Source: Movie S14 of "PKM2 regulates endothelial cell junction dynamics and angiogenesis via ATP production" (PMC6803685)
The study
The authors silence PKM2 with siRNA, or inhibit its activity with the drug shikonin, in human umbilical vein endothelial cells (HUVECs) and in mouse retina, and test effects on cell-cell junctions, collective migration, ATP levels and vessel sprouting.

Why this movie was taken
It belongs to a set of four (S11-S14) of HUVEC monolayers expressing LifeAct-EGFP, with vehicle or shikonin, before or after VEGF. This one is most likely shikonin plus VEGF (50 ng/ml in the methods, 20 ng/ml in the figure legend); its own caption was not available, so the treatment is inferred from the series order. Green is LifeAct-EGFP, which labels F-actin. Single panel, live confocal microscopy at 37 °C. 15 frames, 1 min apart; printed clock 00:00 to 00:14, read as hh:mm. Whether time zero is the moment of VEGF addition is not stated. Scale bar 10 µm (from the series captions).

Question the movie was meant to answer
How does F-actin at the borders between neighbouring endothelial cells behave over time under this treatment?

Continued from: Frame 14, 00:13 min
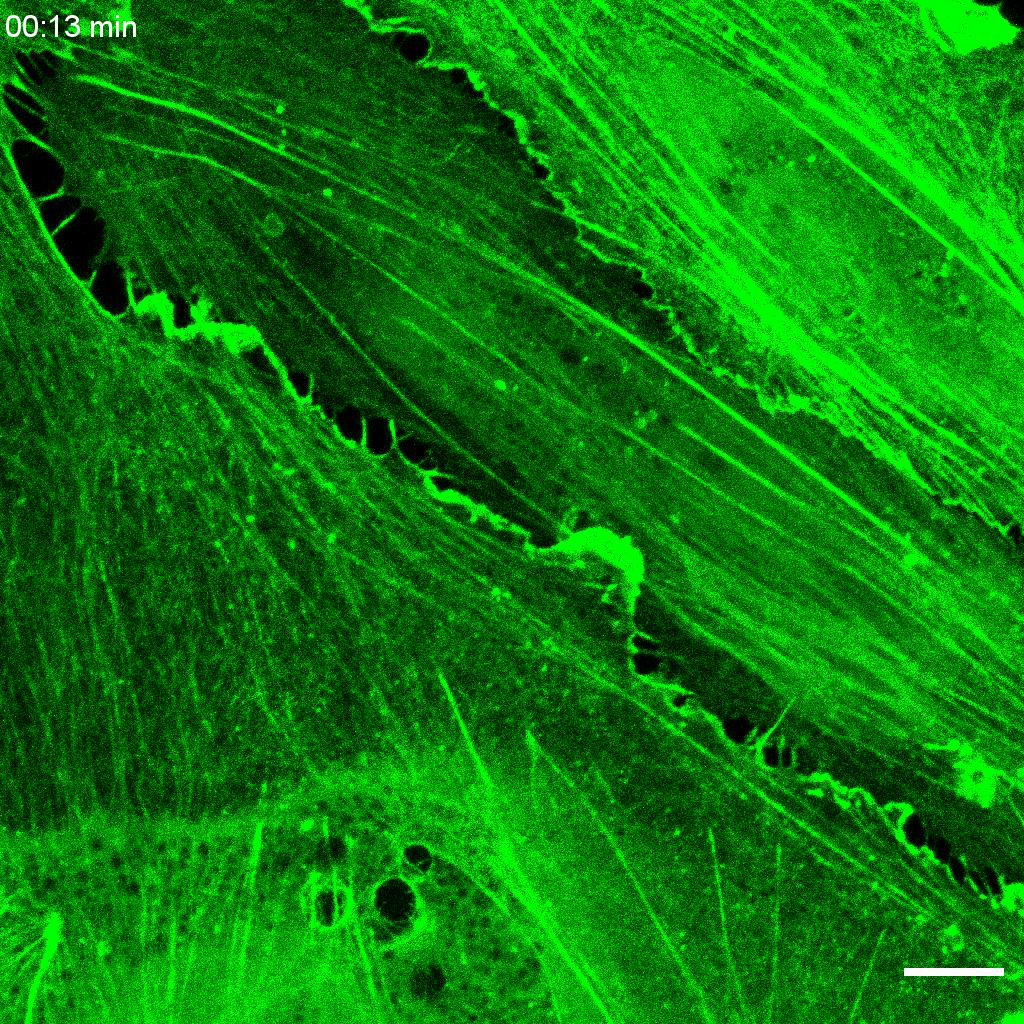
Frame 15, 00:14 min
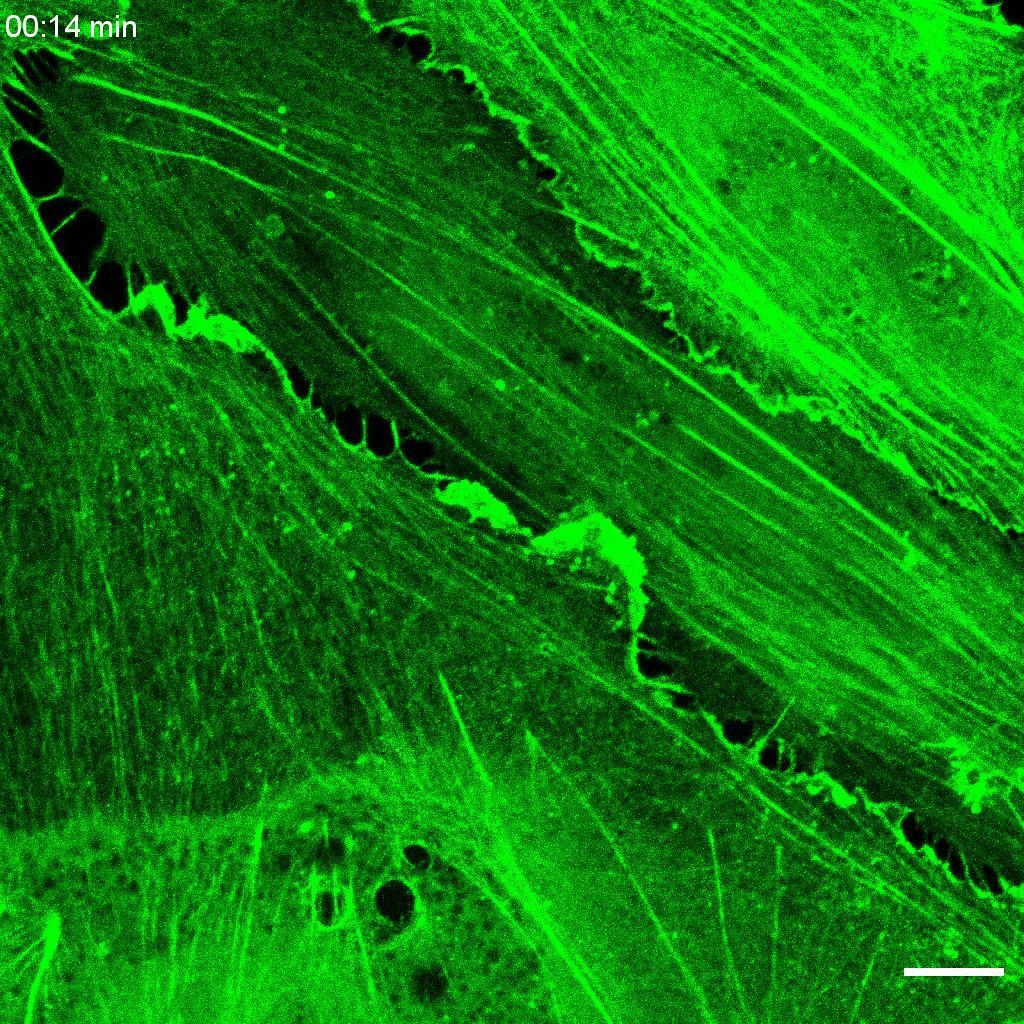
The lower-flank neighbour rebuilds the sheet it had just dismantled, so that withdrawal was one phase of repeated protrusion rather than the end of repair. Within a minute its thin band becomes a dense F-actin patch about 8 µm long, while the second sheet broadens and extends farther along the border, covering the place where the faint ring lay. The band toward the blunt end persists at about 14 µm. Local Rac-Arp2/3 bursts followed by rapid disassembly probably drive this cycling.

Sealing still fails to spread: the neighbouring bridged gaps widen by about a third in this minute, the largest blunt-end gaps stay open, and a hole farther along the lower flank lengthens. The brightest neighbour closes a small mid-border hole, but the corner patch largely disappears, supporting a brief ruffle.

Over 14 minutes, then, borders remodel vigorously without sealing lastingly: total gap area ends where it began, near 95 µm². In the companion film of these cells in shikonin alone, dense border ruffles had nearly vanished, so the burst here fits a VEGF response that the drug has not abolished. The vehicle cells given VEGF also make dense ruffles within minutes, but one field per condition cannot say whether shikonin weakened the response.

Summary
Endothelial neighbours stay sealed when protrusions and VE-cadherin adhesion keep pace with actomyosin pull; VEGF is known to loosen that balance. LifeAct-EGFP shows F-actin here, not the adhesions or the forces. At 0 min, both flanks and the blunt end of the central cell are already broken by gaps crossed by thin actin bridges. By 3 min, the brightest neighbour extends an actin fringe that seals most upper gaps by 7 min, but several reopen by 11 min. From 5-7 min, the lower-flank neighbour builds ruffles that thicken by 9-11 min into dense sheets, probably Arp2/3-driven and resembling the junction-associated intermittent lamellipodia (JAIL) that restore VE-cadherin contact in other endothelial cultures (PMC7815704). One sheet collapses at 13 min and is rebuilt at 14 min, and a second repair zone forms toward the blunt end from 9-11 min. The largest blunt-end gaps never close but enlarge by about 70%, as their bordering cable moves outward by about 3 µm, probably under tension. The vacuolated cell's edge retreats 5-9 µm by 7 min, then stops. Many central-cell stress fibres persist throughout, so border protrusions are rearranged much faster than these bundles, although turnover inside a bundle is not visible.

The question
The movie answers partly. Border F-actin is highly dynamic but uneven: ruffles form, spread and disassemble within minutes, closing some gaps (7, 11 and 14 min) while bridged gaps beside them persist or widen (11 and 14 min). Dense F-actin along the lower flank rises from almost none until 4 min to about 65 µm² at 14 min, without a continuous seal. Total gap area falls from about 97 to 81 µm² by 8 min and is back to 95 µm² at 14 min, so repair moves the gaps around more than it removes them.

The companion films help. The same cells in shikonin alone showed dense ruffles only early and hardly any later, while their gaps grew from about 35 to 65 µm²; the opening therefore began before this film, and the ruffle burst here is what VEGF, as inferred, probably added. Vehicle cells without VEGF make no comparably dense sheets along the border measured, although they also have gaps. With VEGF, vehicle cells make dense ruffles along most of one border, starting within about 4-8 min, and cover more area than here. Neither assembly nor disassembly is thus abolished by shikonin. A weaker response is possible, but one field per condition, unequal LifeAct brightness and no VE-cadherin marker prevent a firm conclusion.

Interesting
1. Border repair looks one-sided: the neighbours appear to make nearly all the gap-filling ruffles, while the central cell's only clear border lobes, at 9 min, retract by 11 min. The central cell is not inert, because a dense F-actin patch grows inside its far end from 5 min to about 5 µm across. This could mean polarised Rac activity or unequal tension. Confidence is moderate, because overlapping lamellae hide ownership. Mosaic two-colour LifeAct with a Rac biosensor would test it.

2. Dense ruffles recur at particular border segments, while bridged gaps between them stay open. In the shikonin-alone film, the early ruffles lay within several micrometres of the second sheet and of the repair zone toward the blunt end. Residual adhesions or local ATP supply might set these sites. The pattern is clear here, but its cause is a guess. VE-cadherin and ATP-sensor imaging, with local laser cutting of bridges, could separate the two.

3. Vacuole-like compartments in the lower cell gain actin rings from 1-3 min; one ring later thins as the neighbouring compartment clears into a dark, round lumen. Dark compartments, but no clear rings, were already seen in this cell in shikonin alone, so the vacuoles came first and the actin later. They could be macropinosomes or stressed, swollen endosomes with local actin assembly. Confidence in the rings is good, though focus changes affect their brightness; compartment identity is uncertain. Dextran uptake, Rab5/LAMP1 markers, z-stacks and a vehicle control would test this.

